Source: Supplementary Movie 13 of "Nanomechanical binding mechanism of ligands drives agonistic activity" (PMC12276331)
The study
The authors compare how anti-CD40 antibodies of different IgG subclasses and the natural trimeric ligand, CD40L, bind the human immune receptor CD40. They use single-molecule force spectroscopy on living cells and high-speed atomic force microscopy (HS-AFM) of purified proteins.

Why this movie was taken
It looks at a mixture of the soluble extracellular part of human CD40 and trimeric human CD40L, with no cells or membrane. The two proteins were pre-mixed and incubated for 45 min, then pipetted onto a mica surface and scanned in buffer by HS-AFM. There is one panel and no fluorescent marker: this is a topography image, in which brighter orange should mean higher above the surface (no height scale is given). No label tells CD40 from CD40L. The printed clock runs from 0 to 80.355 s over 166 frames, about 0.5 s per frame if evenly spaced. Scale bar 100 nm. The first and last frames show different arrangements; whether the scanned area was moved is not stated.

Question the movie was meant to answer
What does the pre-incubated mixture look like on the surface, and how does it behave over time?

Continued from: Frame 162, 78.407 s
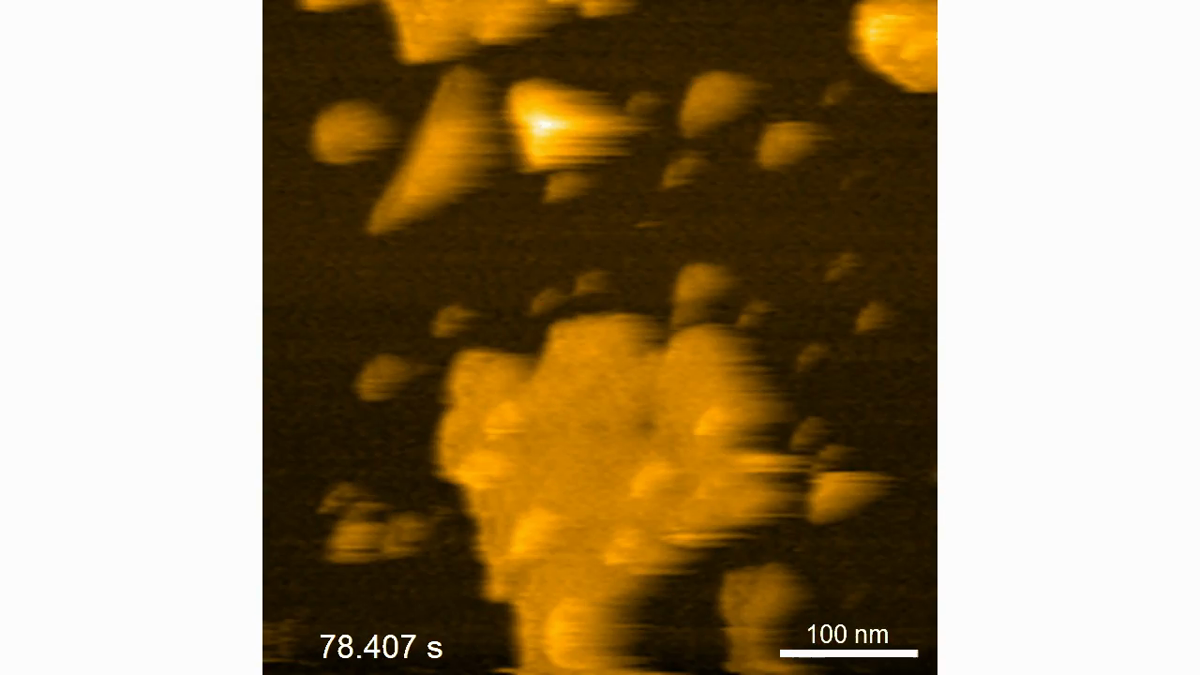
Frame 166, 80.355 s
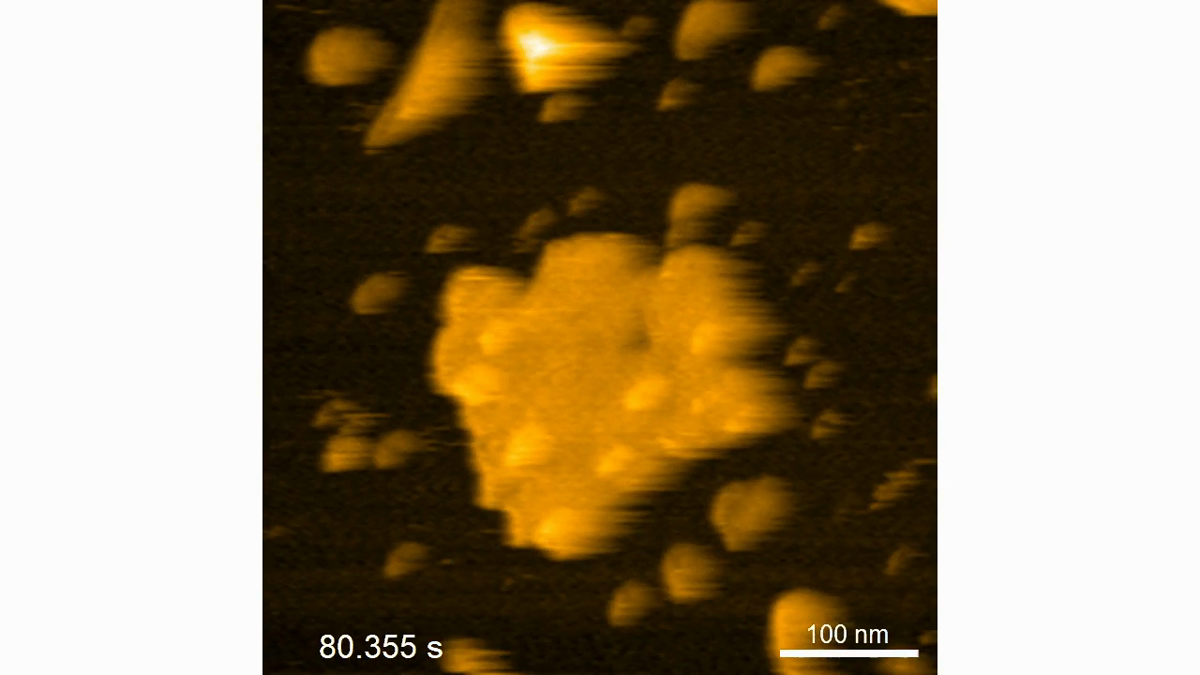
The sheet holds together while a neighbouring body at its edge loses most of its bulk. That body, about 50 nm across and just off the sheet's right side at 78.4 s, is reduced by the next scan, 0.5 s later, to a speck of about 20 nm at the same spot, which then stays to the end. The tiny particles beside it remain, so scan movement cannot explain the loss. It probably broke up or was swept off by the tip, leaving a pinned remnant. Streaky material then appears in differing places within about 70 nm, fitting mobile fragments. The sheet's right lobe becomes more speckled but no longer, so partial capture there is only a guess.

Now fully in view, the sheet is about 235 nm long. Its dip and stacked high spots persist. To the end, the mixture thus combines durable preformed assemblies with a loosely held fraction, without establishing which contacts are specific CD40–CD40L binding.

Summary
CD40L is a trimer that can hold up to three CD40 receptors; on cells this gathers receptor tails for signalling. Here only the purified ectodomain meets its ligand, and after 45 min the mixture already holds small particles beside bodies far larger than one such complex (0 s). As the scanned area moves over the mica, it reveals beaded, branched chains (about 10–30 s), a network enclosing a bare pore (about 40–72 s) and a broad sheet carrying taller spots (about 77–80 s). Each keeps its form while in view, so most assembly apparently preceded imaging, in solution or during adsorption.

Smaller changes occur around this stable base. Specks of about 15–20 nm hop tens of nanometres between scans and usually touch larger bodies only briefly (23–29, 55–60 and 64–69 s). A particle of about 30 nm does come to rest against a chain by about 24 s, and a cap appears on a two-lobed body at 44.8 s and stays until it leaves view after 72.1 s. One large body is lost by 39.0 s, and another shrinks to a speck by 78.9 s. A loosely held, mobile fraction thus coexists with durable assemblies, although the tapping tip may have caused some changes.

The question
Partly answered. The mixture looks heterogeneous: particles of about 10–30 nm, rounded bodies of 35–60 nm, and chains, networks and sheets of roughly 200–350 nm (0, 20.454, 45.291, 70.615 and 80.355 s). Over seconds to tens of seconds, the large assemblies persist without visible fusion and with only small additions, best shown by the ring between 45.291 and 70.615 s; it is small or loose material that moves, arrives or leaves. Apparent changes between distant frames mostly reflect new scan areas. The movie cannot identify either protein, prove specific binding, or separate intrinsic stability from mica attachment. The study's other movies show CD40L alone as compact particles about 15 nm wide, and CD40 alone as small oligomers that can split, but in views of only about 30–50 nm. The authors report no such clusters for their IgG antibodies under the same protocol. CD40 alone and CD40L alone, imaged over the same large area after 45 min, would still be needed.

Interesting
1. Rounded bodies of about 45–60 nm match chain lobes in size, suggesting that preformed units join. One trimer with three receptors is too small, so CD40–CD40 self-association, which depends on its extracellular region (PMC6683420), or nonspecific aggregation could contribute. Confidence: moderate for the size match, low for the mechanism. Test: mass photometry before adsorption, varied ratios, and CD40L binding-site or CD40 self-association mutants.

2. The ring keeps its pore, about 55 nm across at half height, for about 30 s and close neighbours do not fuse, while small specks nearby diffuse freely. This suggests solid-like contacts or pinning of the large bodies by mica rather than a fluid condensate. Confidence: high for persistence, low for the cause. Test: image on a supported lipid bilayer with tethered CD40, and probe solution assemblies by light scattering.

3. The cap stays for about 27 s on a lobe that was smooth before, whereas small specks leave a contact within a scan or two and other bodies are lost, suggesting contacts of unequal strength. Confidence: moderate for capture, low for specificity. Test: vary tapping force, add competing soluble CD40 or blocking antibody, and label one protein for correlated fluorescence.

